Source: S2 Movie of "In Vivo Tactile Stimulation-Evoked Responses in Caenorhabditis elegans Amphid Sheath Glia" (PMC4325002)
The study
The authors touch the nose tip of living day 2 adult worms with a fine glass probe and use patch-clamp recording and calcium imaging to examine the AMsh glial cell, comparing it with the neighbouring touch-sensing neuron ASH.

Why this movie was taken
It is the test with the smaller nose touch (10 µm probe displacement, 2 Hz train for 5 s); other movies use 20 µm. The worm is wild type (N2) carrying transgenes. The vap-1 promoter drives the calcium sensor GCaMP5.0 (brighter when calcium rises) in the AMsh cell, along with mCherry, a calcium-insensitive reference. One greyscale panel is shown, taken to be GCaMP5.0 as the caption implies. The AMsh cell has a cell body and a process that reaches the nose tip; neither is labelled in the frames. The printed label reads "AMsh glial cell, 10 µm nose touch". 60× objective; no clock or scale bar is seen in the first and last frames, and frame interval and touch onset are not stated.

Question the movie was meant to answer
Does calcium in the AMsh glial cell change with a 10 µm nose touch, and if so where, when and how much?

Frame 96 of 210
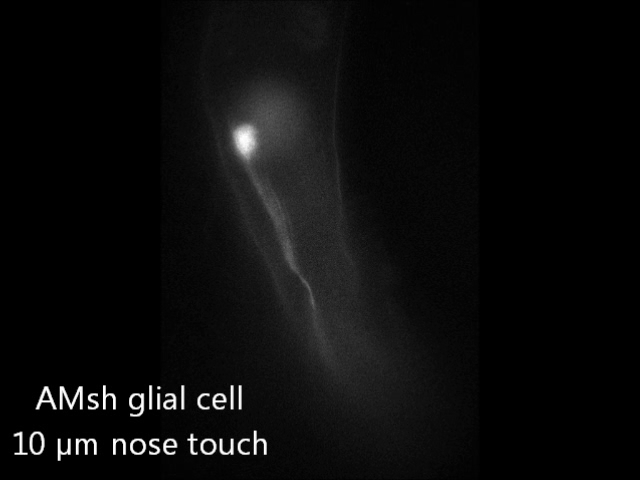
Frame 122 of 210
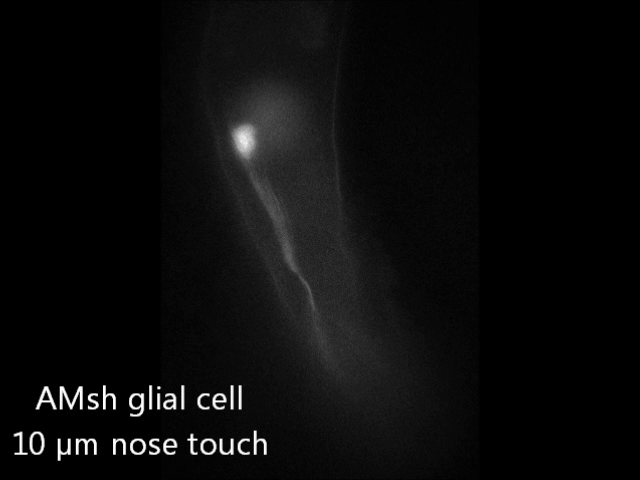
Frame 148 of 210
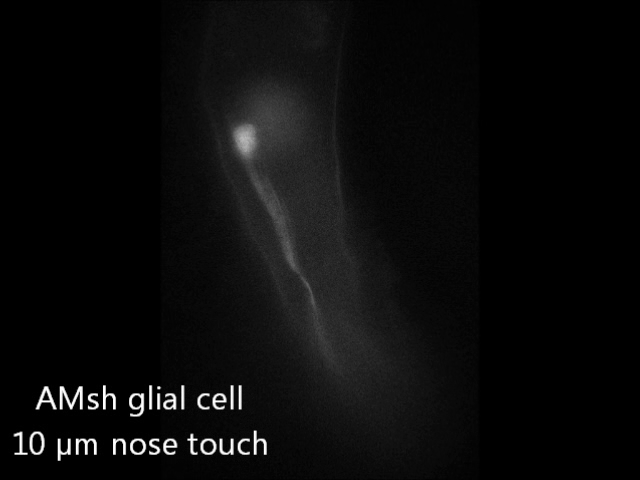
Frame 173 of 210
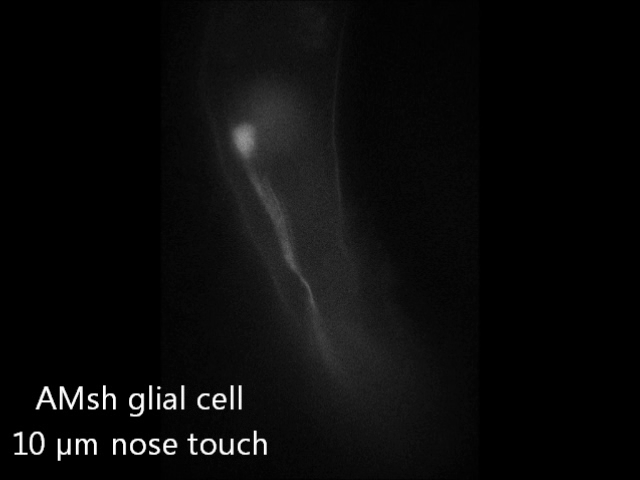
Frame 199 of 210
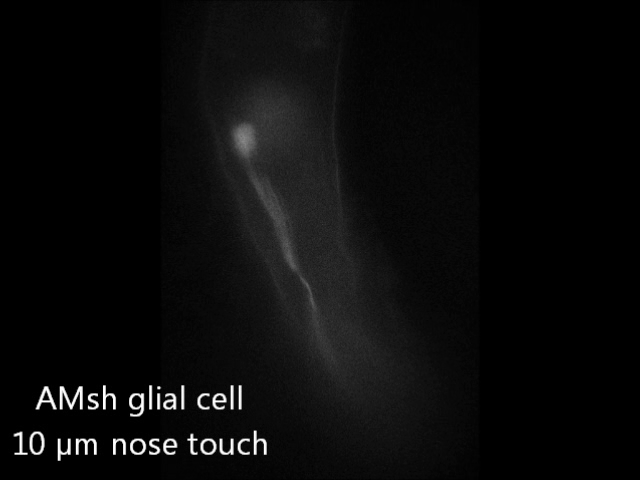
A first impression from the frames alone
The last compartment to respond recovers, while the process stays raised to the end. In the frames, the cell body fades steadily after about 83 and ends near or below its starting brightness, while the process, barely visible at rest, stays plainly bright through 209. The partner's glow and the tissue dim over the same frames, so a steady process signal despite bleaching may even hide rising calcium. By established reasoning, a thin process has much surface for its volume and should clear calcium quickly. I infer a lasting source in the process, or weak removal there, and so two compartments that separate after the wave. A sustained rise beside the sensory endings could serve a long-lasting glial output such as secretion, which is speculation. Focus drifting toward the process is the main alternative.

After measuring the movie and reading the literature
Glial process stays bright while cell body fades
In one worm given a light nose touch, the long arm of a glial cell kept its raised calcium-sensor brightness to the end of the recording while its cell body, the last part to respond, faded to below its starting level, but how much of that fading is falling calcium could not be determined.

First, what could not be tested. This movie has no mCherry channel, no untouched control and no second worm at 10 um. The available substitute, the partner cell that does not respond, fails to decide: normalised to it, the cell body's recovery is anything from 4% to 104% depending on background.

What is seen, in one cell of one worm, is clear. A light nose touch starts a signal that runs from the nose end of the process to the cell body. The cell body rises from about 157 to 234 and ends at 107. All 4 process segments end at 96-98% of their peak-window value and at 2.2-3.6 times their pre-touch level; 37 of 40 positions keep over 85%. Widths are stable, and a corrected registration finds no sideways movement above 1 px of the cell body after the response begins. Focus drift is therefore unlikely, though not excluded.

Several measurements go against a simple 'recovery'. The cell body was already dimming before touch, the partner loses about half its net signal, and the printed 10 um ratio also falls before touch. Bleaching or falling resting calcium could make much of the fade. Yet dimming shared by the whole cell should also dim the process, which stays flat. So the compartments part, but which of them changes in calcium, and by how much, is inferred. Sensor saturation may flatten the process.

In S1 (20 um) all 8 process segments of 2 cells end at 2.0-3.4 times pre-touch, but the most distal segments lose about half of their rise, while the cell bodies stay high. In S5 the cell body stays high. The falling cell body thus appears in 0 of 2 other AMsh movies. Stimulus strength is one explanation; a difference between worms is another.

The paper reports the wave and the weaker 10 um response, without recovery by compartment. Fig 3D already plots a process raised at 120 s, with the cell body more sustained. S3 Fig A plots a 10 um ratio ending below baseline, compartment unnamed. What remains new is the 10 um contrast, in one cell. The touch current ends in about 12 s at 15 um, so something else probably holds the process up; a local source, slow removal and tip injury are untested, and secretion is speculation.

The nearest parallel outside the worm is mouse astrocytes, where only strong stimulation leaves the soma active after processes decay. The decisive test is the ratio in both compartments at 10 and 20 um in the same worms.

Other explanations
1. Bleaching or baseline run-down makes most of the cell body's fall (about 25% as main account; very probably contributes). For: pre-touch decline; partner loss; the S3 Fig ratio also falls before touch; with tissue subtraction the partner-normalised recovery is only 4-32%. Against: with no or dark subtraction recovery is 84-104%; bleaching common to the whole cell should dim the process too, and it does not. Then process calcium would have to creep up.
2. GCaMP saturation in the process hides a slow fall (about 15%; may coexist). For: middle segment is flat from its first peak. Against: forward overshoot here and decaying distal segments in S1. It would still mean high calcium.
3. Focus drift (about 5%). Against: stable widths and a travelling front. For: a small lengthwise displacement of the cell body and no focal stack.
4. Display clipping or repeated frames (under 5%): process unclipped, repeats collapsed.
Tip injury by the probe is a possible cause within the best explanation, not separable here.

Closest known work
PMC4325002 (source; passages read, Figs 2, 3, 4, S3 viewed) is the nearest. Same: wave, and process raised for about 90 s at 20 um (Fig 3D). Differs: there the cell body is the more sustained part; no 10 um process trace. Left as new: one 10 um cell with a flat process and a falling cell body.
PMC11089000 (passages read): mouse astrocytes; strong but not weak stimulation leaves the soma active after the processes decay. Same: soma persistence depends on stimulus strength. Differs: mammal, noradrenaline; no process outlasting the soma in the passages read.
PMC9247319 (passages read; figures not seen): touch raises calcium in AMsh soma and processes via EGL-19; no compartment recovery comparison in those passages.
PMC12231307 (passages read): AMsh touch transients that adapt; none on compartments.
PMC12675366 (review passages): no compartment kinetics found.
PMC8813913 (could not be opened): may hold relevant kinetics.

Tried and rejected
Complete cell-body recovery: dropped. Extrapolating the pre-touch decline gives 103 versus 107 observed raw but 59 versus 76 net; partner-normalised recovery ranges 4-104%. My earlier figure of about 60% came from one background choice.
First registration: failed to see a known shift, replaced by; cuticle boxes in a check give scattered lengthwise values because an edge fixes only the sideways position.
Process pre-touch extrapolation: dropped, a 2.5-3 px shift falls in that window.
S3 Fig A as this movie: inconclusive.
S5: process not resolved; its cell body stays high. S1 lower cell body nears clipping at 254, so its late level is a lower bound. S1 forward maxima include one frame with the nose displaced (frame 64).

